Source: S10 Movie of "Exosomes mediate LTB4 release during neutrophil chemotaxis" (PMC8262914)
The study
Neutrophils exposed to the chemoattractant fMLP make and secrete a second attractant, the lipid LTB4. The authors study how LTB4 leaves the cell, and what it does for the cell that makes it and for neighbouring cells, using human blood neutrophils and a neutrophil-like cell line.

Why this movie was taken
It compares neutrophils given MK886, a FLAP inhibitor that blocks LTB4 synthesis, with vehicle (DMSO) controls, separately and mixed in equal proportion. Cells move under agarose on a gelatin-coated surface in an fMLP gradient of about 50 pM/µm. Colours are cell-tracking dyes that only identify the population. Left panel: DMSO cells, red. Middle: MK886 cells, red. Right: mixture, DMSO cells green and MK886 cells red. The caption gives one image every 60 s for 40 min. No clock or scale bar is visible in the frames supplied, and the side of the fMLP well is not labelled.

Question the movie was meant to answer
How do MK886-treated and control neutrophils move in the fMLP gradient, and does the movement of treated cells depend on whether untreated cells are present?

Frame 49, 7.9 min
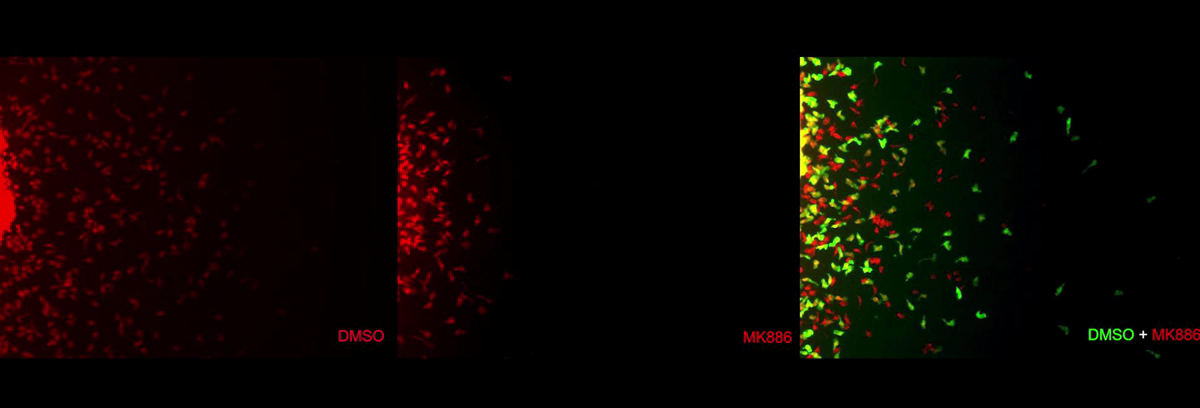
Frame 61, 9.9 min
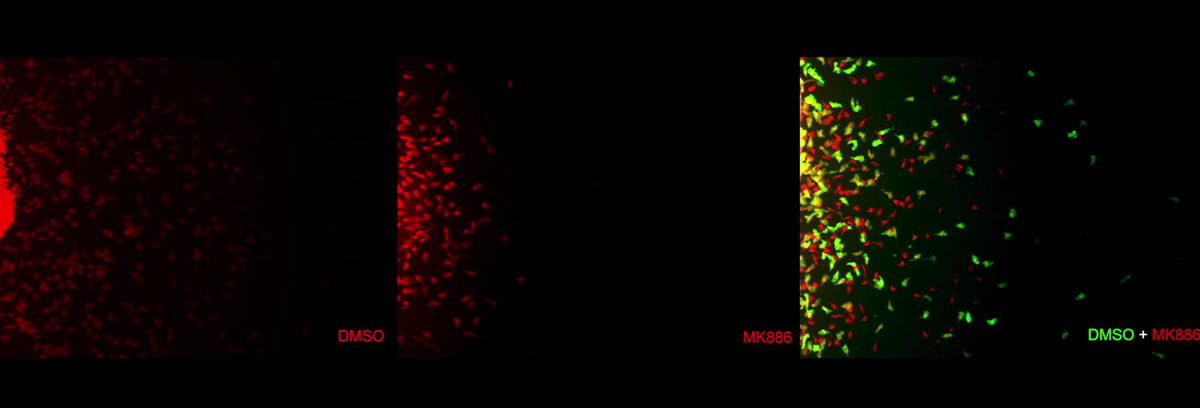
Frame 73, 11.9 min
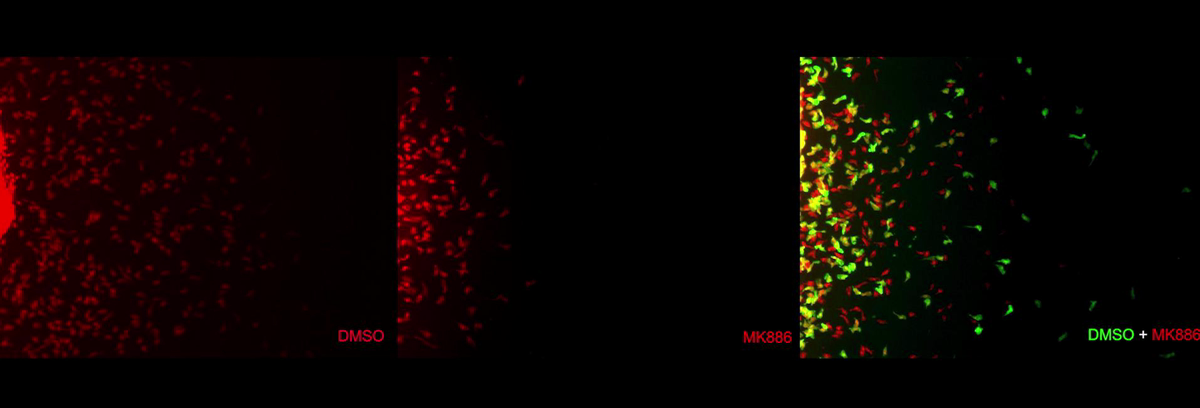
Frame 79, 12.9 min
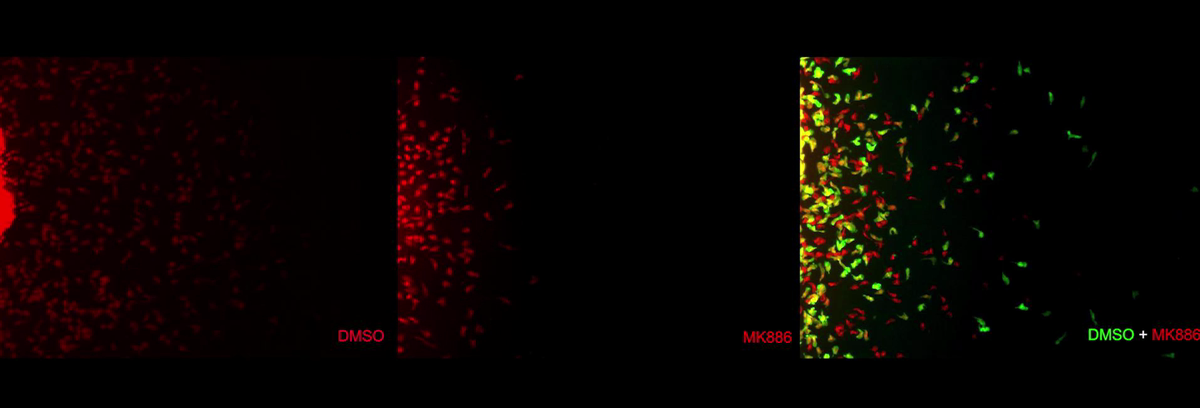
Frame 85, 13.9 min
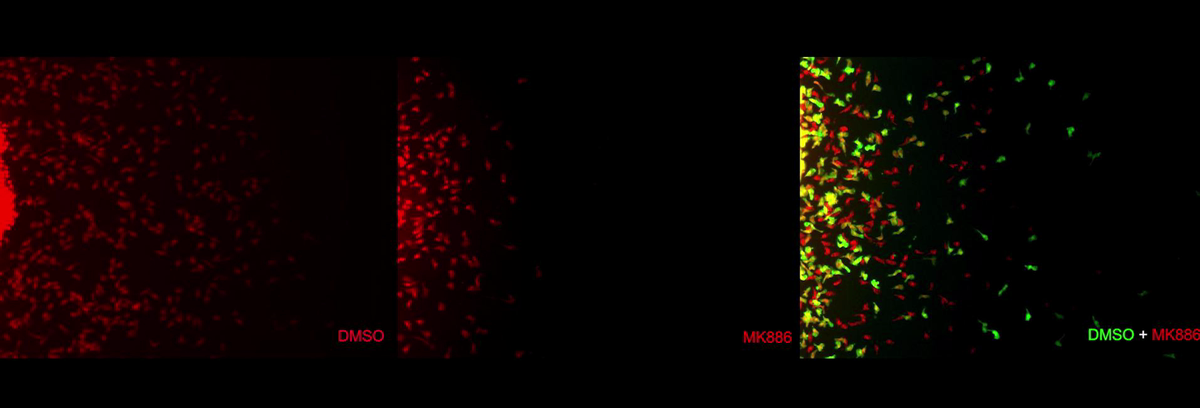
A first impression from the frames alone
DMSO cells recruit poorly when mixed with MK886 cells, and the non-producers later outnumber them in the gap. Seen: by the notes' approximate counts, DMSO cells beyond ten lengths in the mixture level off near 55-60 from about 7 min, while DMSO cells alone keep rising to about 350 by 30 min. MK886 cells in the mixture rise from about 10 to 77 and pass the DMSO cells after about 30 min. Known: LTB4 amplifies neutrophil recruitment to fMLP. Inference: the question concerns help given to MK886 cells, but the mixture may also cost the producers. Half the cells make no LTB4, and non-producers could bind or degrade it, so the field may fall below what sustained recruitment needs. This would make non-producers act as sinks or free riders. Loading, dye and field position differ between panels, so the cause is uncertain.

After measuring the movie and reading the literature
Few control neutrophils enter one mixed field
In the single mixed field shown, far fewer normal neutrophils enter the gap than in the field of normal cells alone, but this is one unmatched field, a sister mixture with another drug shows no such loss, and nothing shows that the treated neighbours cause it.

First, what is missing. There is one mixed MK886 field, no replicate, no dye swap, no matched loading and no LTB4 measurement, so no cause can be tested here.

Neutrophils sensing fMLP release LTB4, which recruits others. The first reader saw that control cells, which make LTB4, entered the gap poorly when half the population could not make it, and proposed dilution or uptake of the signal by the non-producers.

The count difference is there in that one field. Control cells beyond 100 px rise from 51 to 357 when alone and from 24 to about 55 when mixed. The plateau begins near 24 min rather than 7 min and holds across detection thresholds, so dye fading is an unlikely cause. Cells without green pass green-positive cells near 32 min by a strict rule, 57 against 54, and earlier by a loose one. If each control cell behaved as alone, halving their number would give about 180 (inference), so halving alone is not enough.

What causes it is not seen. The deficit is present at once: in the first 8 min the mixture gains 13 control cells and the control field gains 65, although the number near the edge is not much lower, 77 against 98. Later both colours in the mixture lose speed and net displacement. That later slowing therefore cannot explain the early deficit. Both facts would fit a field that differs as a whole, but a general shortage of LTB4 could also produce them. An earlier comparison that seemed to favour a bad field, mixed treated cells going forward more slowly than treated cells alone, weakens to 0.65+-0.29 against 1.89+-0.71 px/min with 33 and 11 tracks, and is not decisive.

The comparison across experiments goes against a general cost to producers. In the GW4869 mixture, control cells reach 223, against 209 alone. This is a weak test: another inhibitor, and only 45 of 260 cells at the front lacked green. In the paper, six movies of tracked cells give 13.40 um/min mixed with MK886 and 13.80 alone; CI is 0.72 against 0.82, a small difference in the direction of a cost. SMPD2 mixtures look alike. Tracks of 40 selected cells do not measure how many enter, and no entry counts were found.

I judge an unmatched single field most likely, about 60%, and call it an artefact of comparison on that basis, not because it was proved. A real cost to producers remains possible, about 12%. Counting entry in replicate mixtures with graded producer fractions would settle it.

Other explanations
1. Too little LTB4 because half the cells make none (dilution), about 15%. For: deficit from the first minutes; both colours slow; lower pooled CI. Against: no deficit in S11; near-equal pooled speed; MK886 cells alone still advance late (11 tracks). Untested: LTB4 level.
2. Non-producers as sinks or free riders, about 7%. For: red-only cells overtake near 32 min. Against: S11, though with few treated cells at its front. Uptake or breakdown is untested.
3. Dye fading or misclassification, about 8%. For: green amplitude falls from about 70 to 44 and green cells also show red. Against: plateau stable over thresholds; red-only cells form a separate group; cannot explain the early deficit. Complete dye loss in some cells is not excluded.
4. Crowding near the edge, about 10%. For: near-edge green rises 77 to 127 with red cells added. Against: S11 near-edge green is about as many (60 to 108) and still enters at 0.62 per near cell in the first 8 min.

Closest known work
PMC8262914 (opened; source, nearest): the same DMSO alone/mixed contrast as speed and CI, no motility difference; left as new is only the lower entry count in one field.
PMC7066204 (opened, passages): model and Dictyostelium work in which cells break down attractant; shows that sinks can shape recruitment, not LTB4 mixtures.
PMC7372224 (opened, passages): neutrophil LTB4 drives zebrafish wound accumulation; no producer-fraction series in passages seen.
PMC12922757 (opened, passages): MK886 lowers directionality after constrictions; passages returned for mixing and rescue show no mixed producer/non-producer populations.
PMC4711796 (opened): primer, no mixture data seen. PMC8262912 (opened): retraction of the earlier version for image problems; names no mixing movie.
Nine searches returned no report of non-producers lowering producer recruitment; Lammermann 2013 and Afonso 2012 were not found as open papers.

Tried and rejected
Late slowing as the whole cause: rejected, deficit precedes it. Dye fading as main cause: rejected by thresholds and separate red-only group. Lower near-edge supply: not seen. Repeated frames: content changes every 6th frame. Different magnification: cell lengths alike.
Forward speed in dense panels is not trusted: DMSO alone gave near zero while its 10th-furthest cell went 162 to 369 px, and S11 green gave 0.15 while its front went 147 to 347 px. A simulated population with true forward speed 2.4 gave 1.6-2.5, so linking error in that simple model does not explain the failure; turnover of cells may. My earlier 0.24 against 2.4 px/min comparison mixed green and red cells and repeated steps of the same cells; redone on red-only tracks it shrinks to 0.65 against 1.89 and is not decisive.
Lag-1 correlation is also high in MK886 alone (0.40 late) and S11 GW4869 alone (0.56), so it is no stall test by itself; at lag 3 those are 0.11 and 0.15 against 0.31-0.41 in the mixture. First tracking attempt failed.

